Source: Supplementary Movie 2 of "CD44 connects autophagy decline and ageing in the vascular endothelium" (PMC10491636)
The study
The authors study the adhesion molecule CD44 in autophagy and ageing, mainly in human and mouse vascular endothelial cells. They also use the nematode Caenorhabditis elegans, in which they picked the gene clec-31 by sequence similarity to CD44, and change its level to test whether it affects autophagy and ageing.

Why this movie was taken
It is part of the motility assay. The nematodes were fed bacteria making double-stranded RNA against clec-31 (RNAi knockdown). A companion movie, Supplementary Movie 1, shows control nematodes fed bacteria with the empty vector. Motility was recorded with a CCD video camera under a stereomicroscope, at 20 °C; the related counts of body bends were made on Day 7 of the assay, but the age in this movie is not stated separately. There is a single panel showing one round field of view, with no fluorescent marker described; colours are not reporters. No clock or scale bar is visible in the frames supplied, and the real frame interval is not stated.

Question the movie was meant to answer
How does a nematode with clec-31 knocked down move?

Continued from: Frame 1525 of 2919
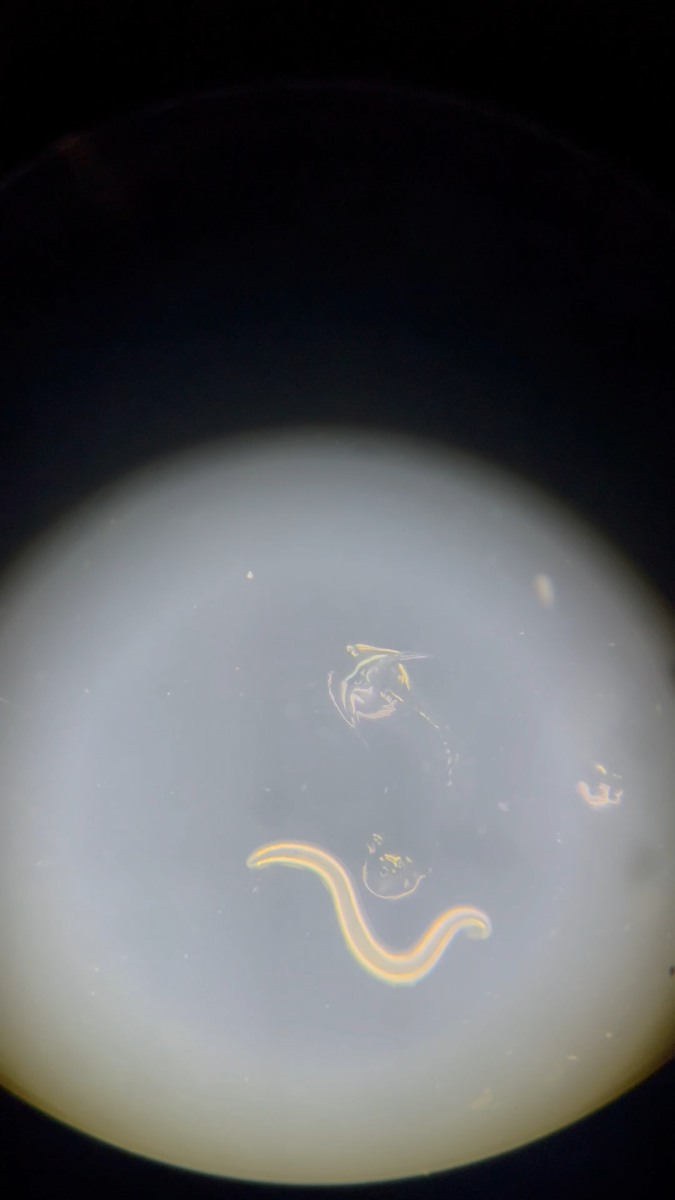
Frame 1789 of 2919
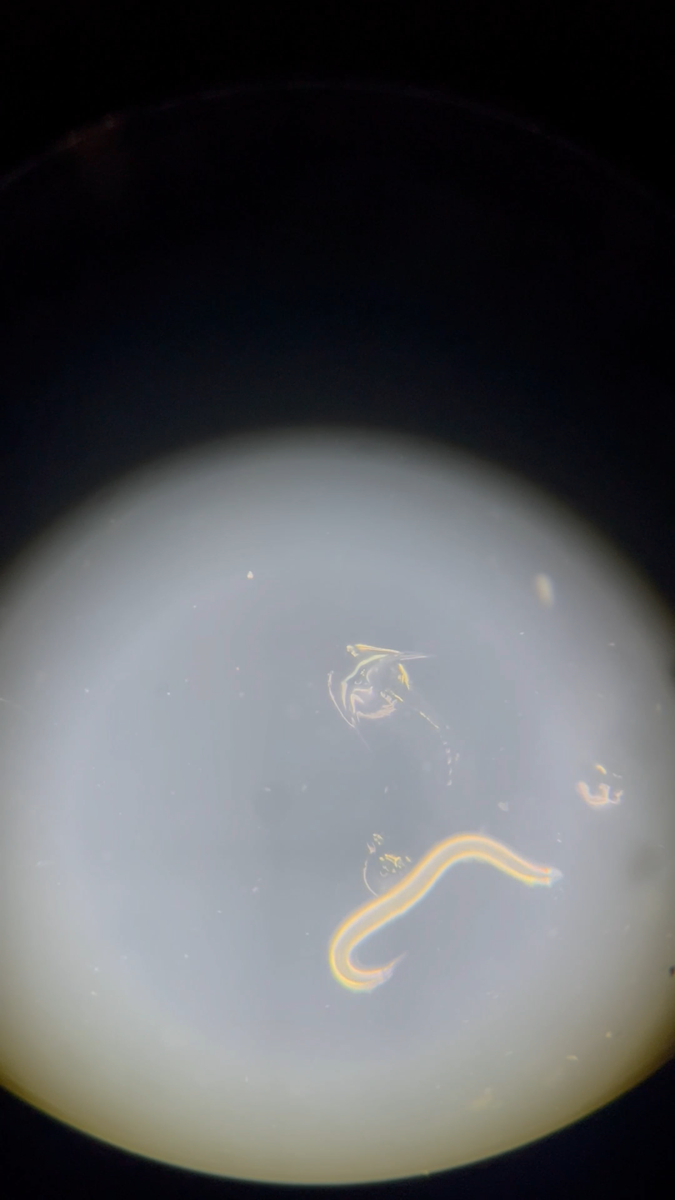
The worm ends its reversal with an omega-like turn, then crawls forward in nearly the opposite direction. Backing fades by about frame 1600 as the deep body bend runs headward and the nose curls in the same direction. By 1657 the body is a hairpin, and by 1701 the head has passed beside the tail. The deep bend then stays almost fixed on the substrate while the body threads through it, drawing the tail into the loop by 1789. The blunt end leads and the thin tail trails, which supports the head identification.

In other worms, this reverse-then-turn sequence is an escape or search manoeuvre; RIV and SMD head motor neurons are implicated in the steep, usually ventral, head bend that starts the turn (PMC3614513). They probably act here. A small step in the outline near mid-body, seen on the debris side during the pause, may be the vulva; if so, the turn is ventral, because the body folds toward that side.

From 1657 the tail travels about a third of a body length in 132 frames, faster than the earlier crawling. Under clec-31 RNAi, this animal can still bend strongly and switch direction, making lasting paralysis an unlikely cause of the earlier pause.

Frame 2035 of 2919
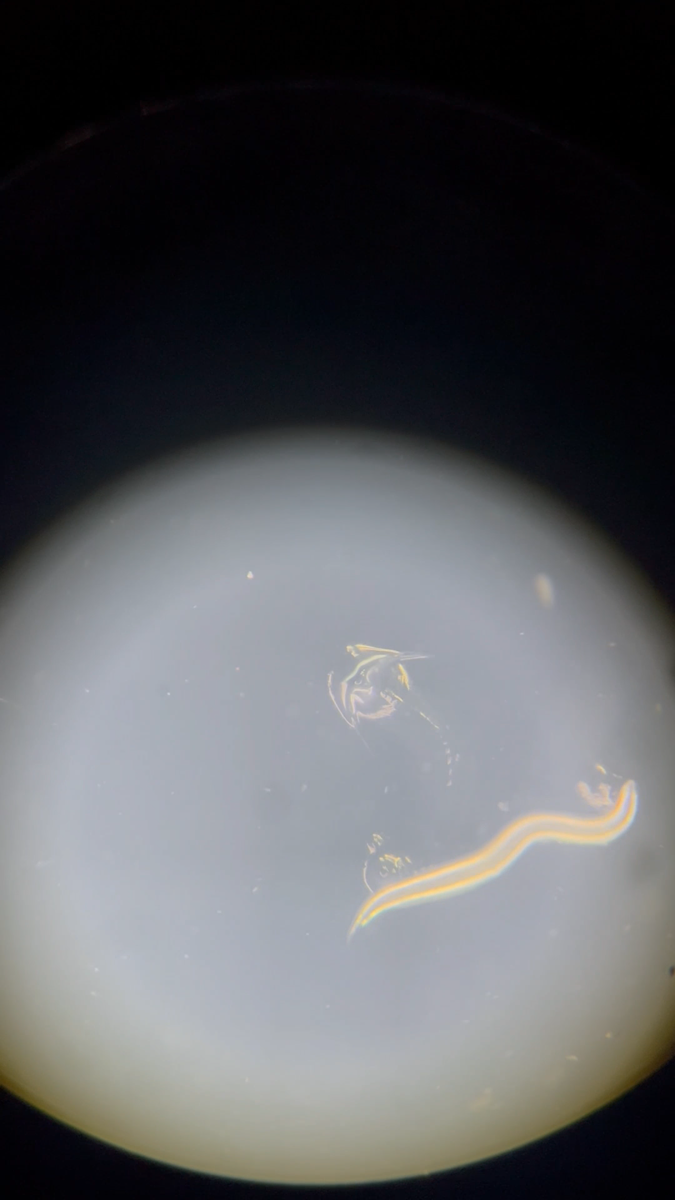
The worm settles back into steady forward crawling after its turn, showing that the forward pattern generator restarts fully. The nose curls toward the small debris patch by frame 1851, swings the other way by 1953, then curls back by 2035. Head postures repeat after about 205 frames, near the fastest earlier cycle, so the pause left no lasting slowing of rhythm.

The deep turning bend leaves through the tail as the body threads out of it. The new bends are shallower and flatten toward the posterior, probably because steep-turn drive has ended and B-type neurons again pass ordinary bends tailward. The head ends roughly 30% of a body length farther on; the tail travels about as far, but rounding the loop leaves it only about 15% from where it started. The bends also drift tailward against the substrate, so slip returns and the tail's post-turn burst is not sustained.

The nose reaches the debris by about 1890 and slides along its edge without reversing. Its turn away fits the ongoing cycle, so neither touch avoidance nor a sensory defect from clec-31 RNAi can be inferred.

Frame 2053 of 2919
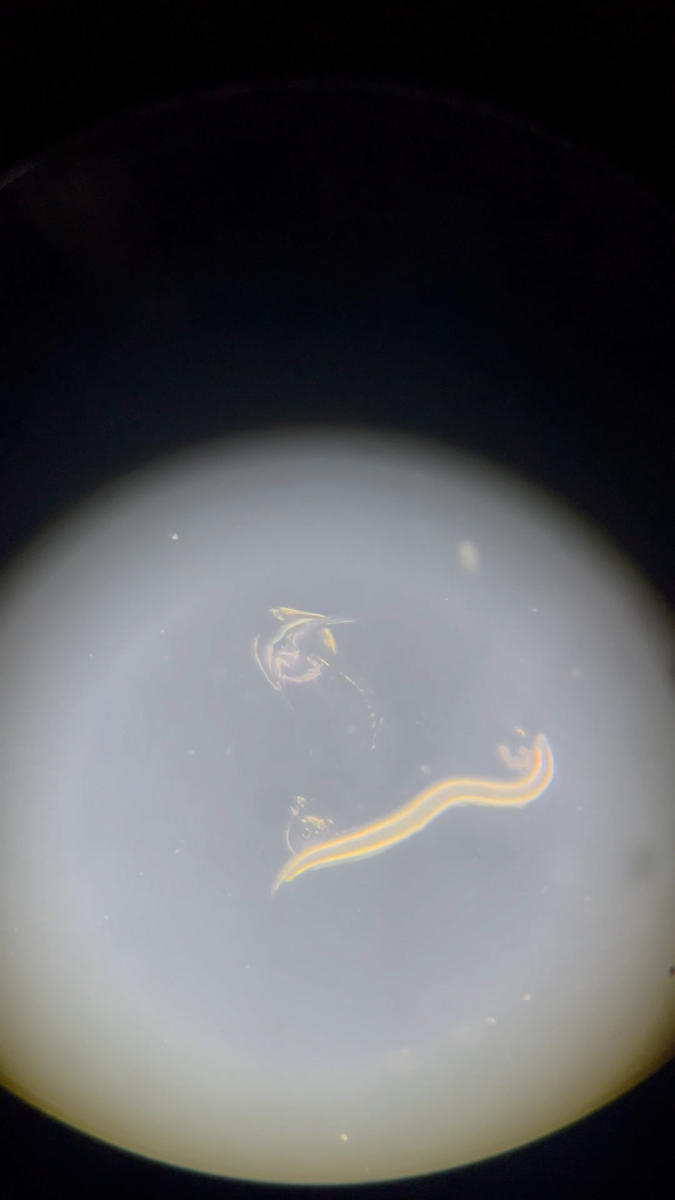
The worm keeps driving its new head bend: measured against the small debris patch, the nose curls farther round it and moves on by about 5% of a body length, mostly sideways into the curl, while the tail follows by much less. The large jump across the view is the field being re-centred, since worm and debris shift together, and the thickened body at frame 2041 is blur.

The midbody bends barely change, as expected for 18 frames, less than a tenth of a cycle at the recent rhythm. Dorsal or ventral head muscle is therefore probably still shortening on the debris side before the bend spreads back, in the same front-first order as before the pause.

The curl is seen on both sides of the field shift, with no reversal or halt. The nose stays close to the debris without withdrawing, but actual contact and the strength of any disturbance are uncertain, so this says little about touch sensitivity under clec-31 RNAi.

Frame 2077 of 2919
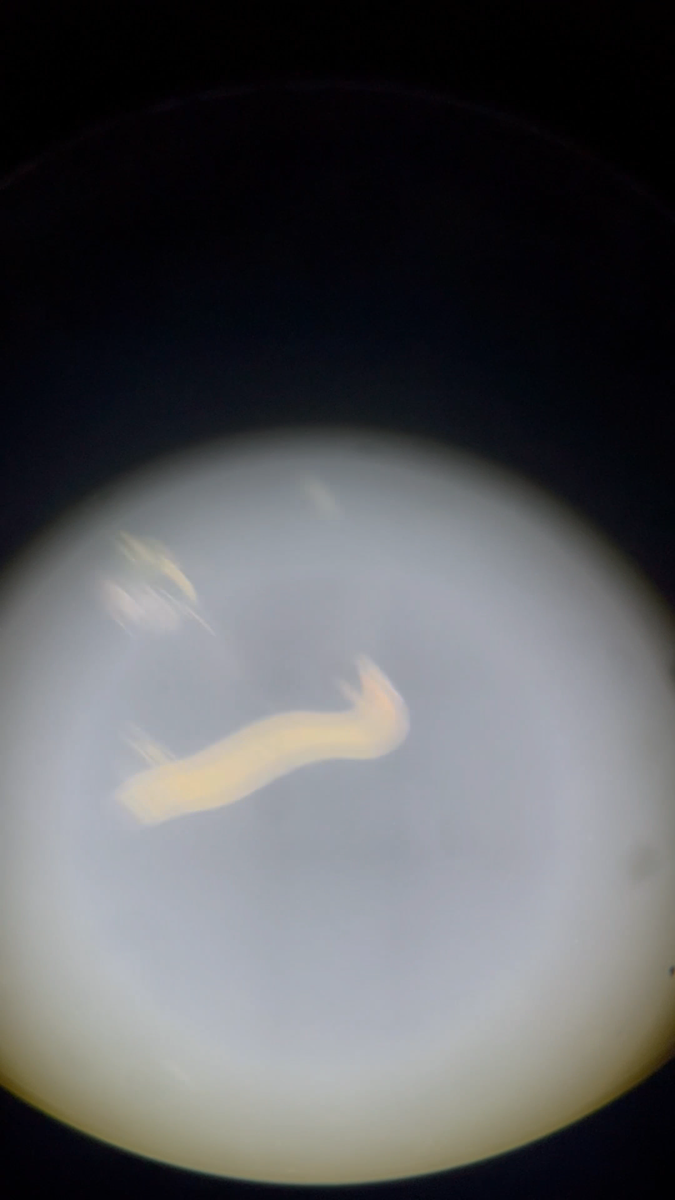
The worm is still building the same head bend as it crawls forward. Up to frame 2071 the nose moves on by a few percent of a body length relative to the small debris patch and hooks slightly farther around it, while the tail gains only about 1–2%. The midbody bends barely change, so muscle on the debris side of the head is probably still shortening and has not yet handed the bend to the neck.

In other worms, SMDD head motor neurons sense the stretch of a head bend (PMC6010301), and GABAergic RME neurons inhibit SMD to limit its size (PMC4854516). If that operates here, the curl should soon stop and reverse, but the swing has not begun. The final frame is blurred by another field shift, so the thickened body is no contraction and finer posture is lost.

The nose slides past the debris without withdrawal. Under clec-31 RNAi, forward head drive continues, but contact is not certain enough to judge touch sensing.

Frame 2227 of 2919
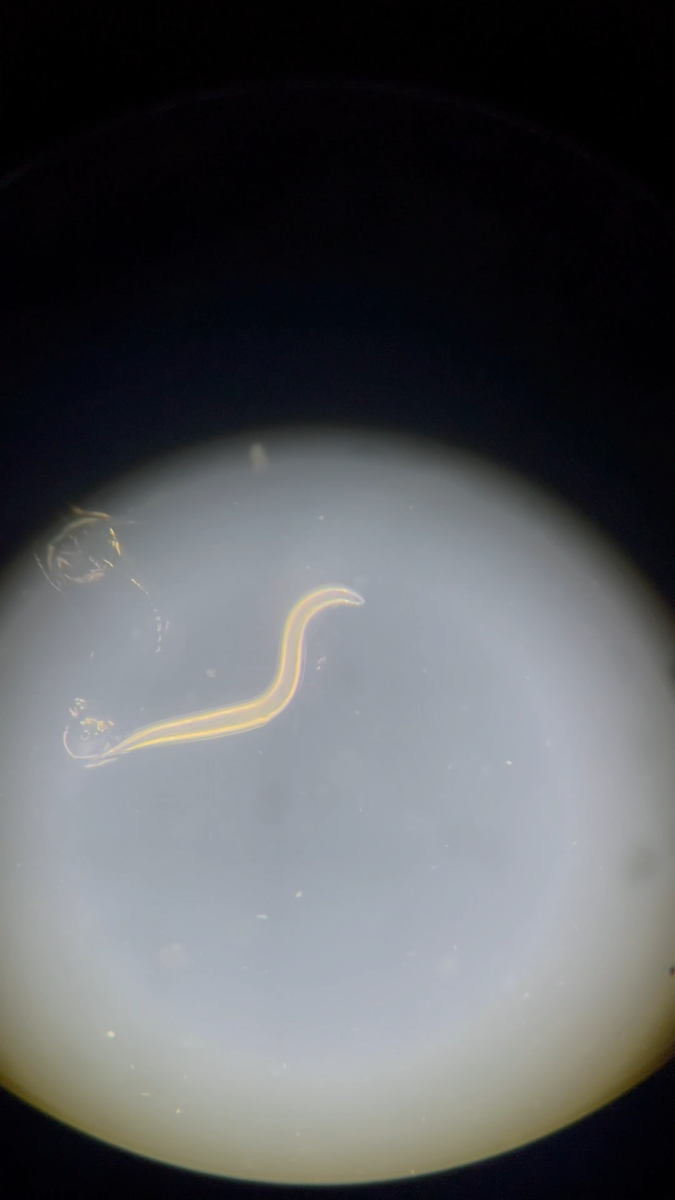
The worm releases its head curl and swings its nose to the opposite side, so the curl at frame 2077 was part of the undulation. The nose is still hooked around the debris at frame 2102, uncurls by 2152, then bends steadily the other way to 2227. This fits the predicted limit on head bending. A model tested in other worms has sensed bending reach a threshold that switches contraction to the other side (PMC8560089); SMD and RME neurons probably contribute, though the turnaround alone cannot identify them.

The old curl widens and travels back into the anterior body, while the posterior flattens as the previous wave fades. The tail advances roughly 10% of a body length, without a pause or reversal. The travelling bend drifts tailward against the substrate, and the neck sweeps sideways by about its own width or slightly more, a direct sign of slip.

That sweep carries the neck over the small debris patch, and only fragments show on the far side, so contact is very likely. Forward crawling nevertheless continues under clec-31 RNAi; such light contact need not trigger avoidance in healthy worms.

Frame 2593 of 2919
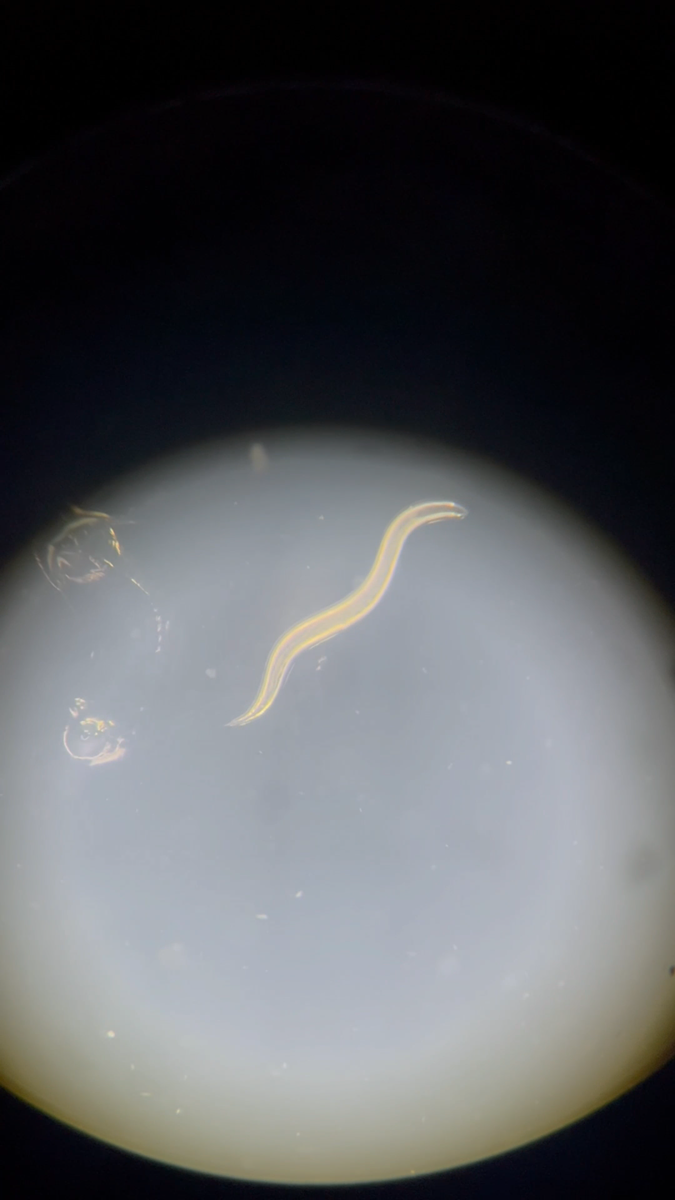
The worm completes one more forward undulation, then enters a second pause. Its head swings across by frame 2349, holds that curl through 2410, then returns by 2532 to roughly its starting bend. That cycle took about 300 frames, after about 275 for the one before it and about 205 soon after the turn, so the rhythm slowed step by step before it stopped. Head and tail each advance about 40% of a body length while an anterior bend travels back to the posterior, drifting tailward against the substrate by much less than that, so slip is modest.

The tail's steps shrink through the interval, and from 2532 to 2593 the worm gains only 1–2% of a body length with every bend nearly frozen. A quarter cycle would normally change the posture clearly. During the first pause the head kept moving; here it stays still as well.

The bends persist, so the muscle has not gone limp. Probably, drive to both head and B-type motor neurons has dropped, as in spontaneous pauses of healthy worms. Fatigue, ageing or clec-31 RNAi could contribute, but only pause rates compared with controls could tell.

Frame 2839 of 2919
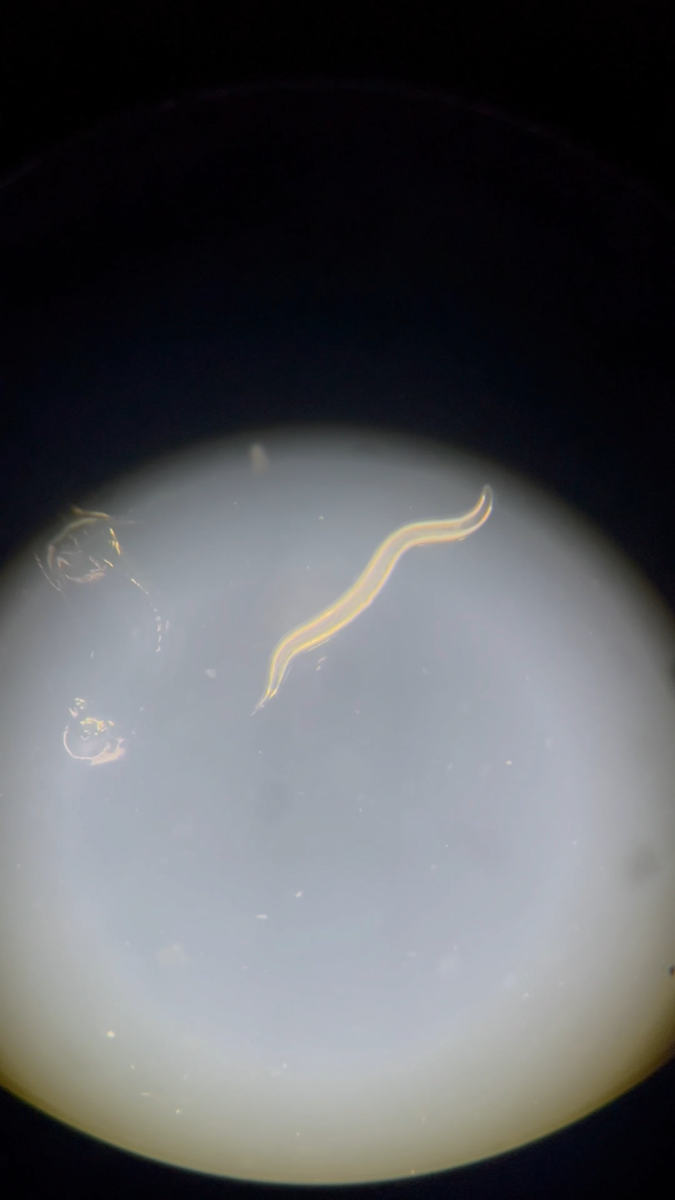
The worm breaks its stillness only partly: head steering restarts and forward drive returns briefly, then propulsion fades again. The nose curls deeply to one side by frame 2675, then swings across to a strong opposite curl by 2839. This half-swing takes at least 164 frames, so a full cycle would exceed about 330, slower than any earlier one.

The tail advances about 7% of a body length by frame 2716, then stays almost fixed against the debris. Over that second phase the neck bend flattens and the midbody straightens, so the head's rhythm is not being passed back as a propulsive wave. The frozen head at frame 2593 was therefore a short lull, and this pause now resembles the first. Head motor neurons such as SMD and RMD are probably active while drive to the body's B-type neurons stays low.

Flattening also preceded the earlier reversal, but no backing is visible yet. The strong head curl argues against general muscle failure, and one slow swing cannot be assigned to clec-31 RNAi.

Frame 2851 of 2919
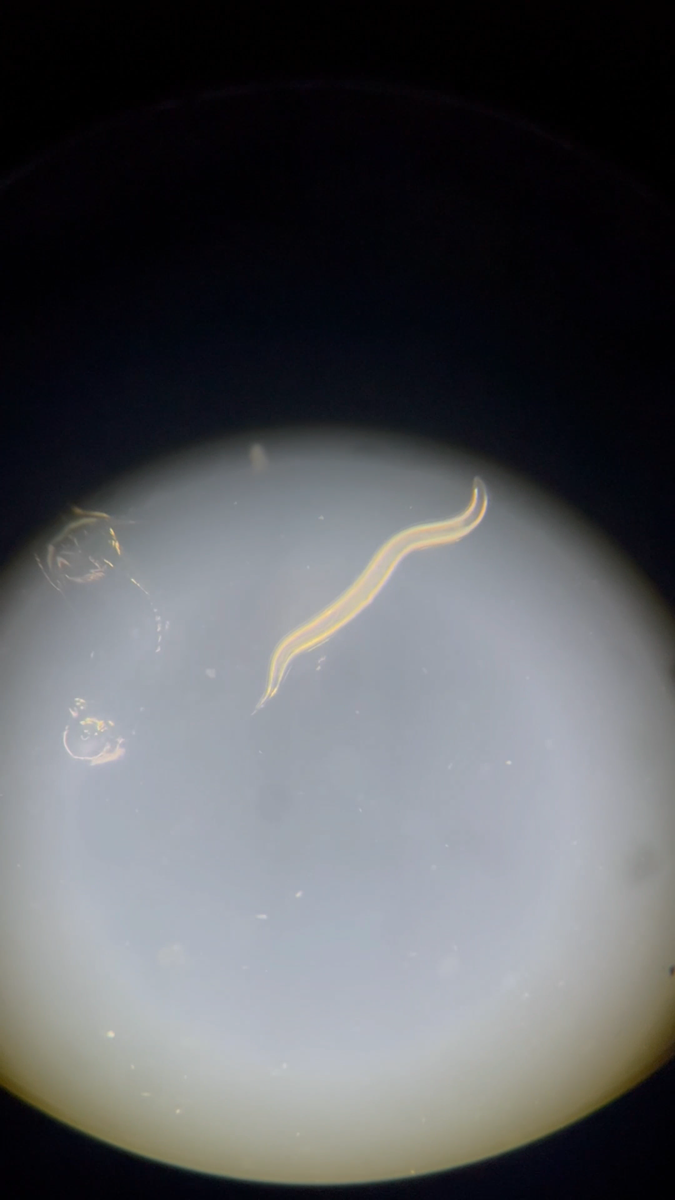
The worm is still tightening the same head curl while the rest of its body stays parked. The nose moves sideways and inward by about 3% of a body length in 12 frames, with the bend deepening steadily. The tail tip and midbody hold their places against the debris, and the plate does not move. Muscle on the inner side of the head is therefore probably still shortening, driven by SMD or RMD neurons, while B-type drive to the body remains low.

The curl noted at frame 2839 had not yet peaked, so this half-swing now lasts at least 176 frames, which would make a full cycle longer than about 350. The slow head rhythm during this pause thus continues, although active bending argues against failed head muscle.

The bend has not visibly spread into the neck, and the worm is not backing up. Renewed crawling or a reversal both remain possible, and this short interval adds no evidence specific to clec-31 RNAi.

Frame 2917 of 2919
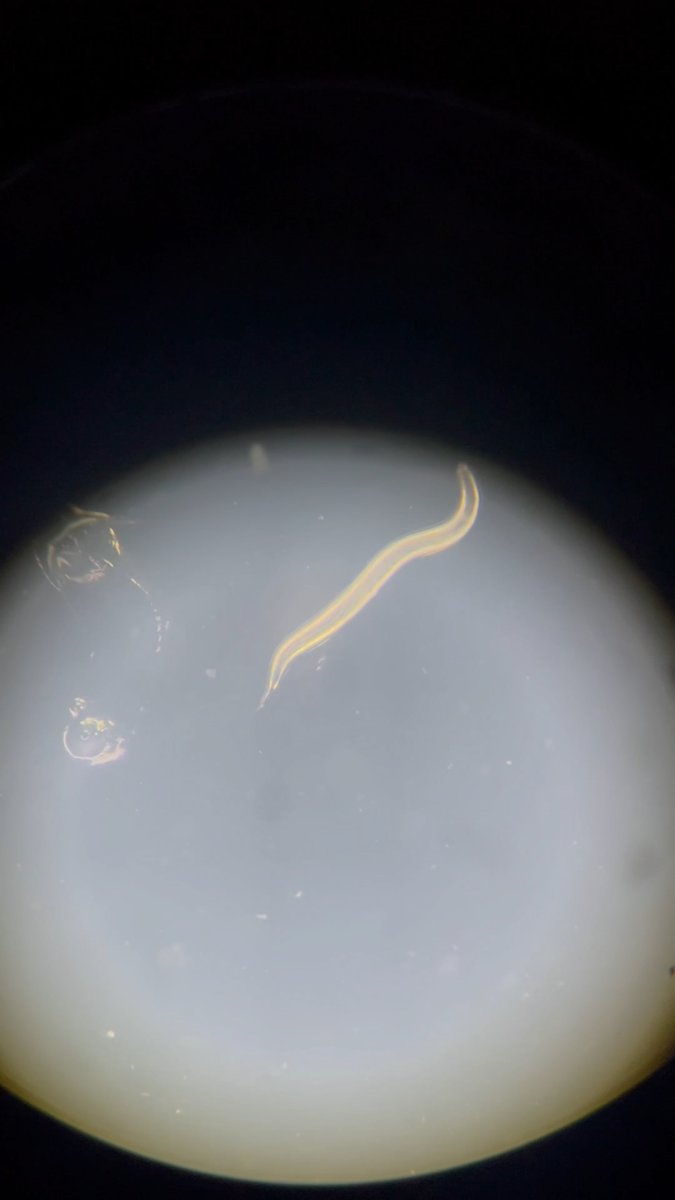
The worm starts to turn its head curl into a body bend, but only weakly: the tight hook opens into a longer curve that takes in more of the anterior, and the opposite neck bend behind it flattens. The nose first extends forward until about frame 2884, then curls inward again on the same side, so the swing back has not begun. The tail follows by only about 2% of a body length, against roughly 8–10% expected at the earlier crawling pace.

The backward spread favours hesitant forward crawling over another reversal. B-type motor neurons near the head are probably being recruited by stretch, while those farther back still receive little drive, since the midbody and tail bends barely change.

The recording ends before propulsion clearly recovers. This clec-31 RNAi animal crawls, reverses and turns, with pauses in which steering outlasts propulsion; whether those pauses are unusually frequent needs age-matched controls and many animals.

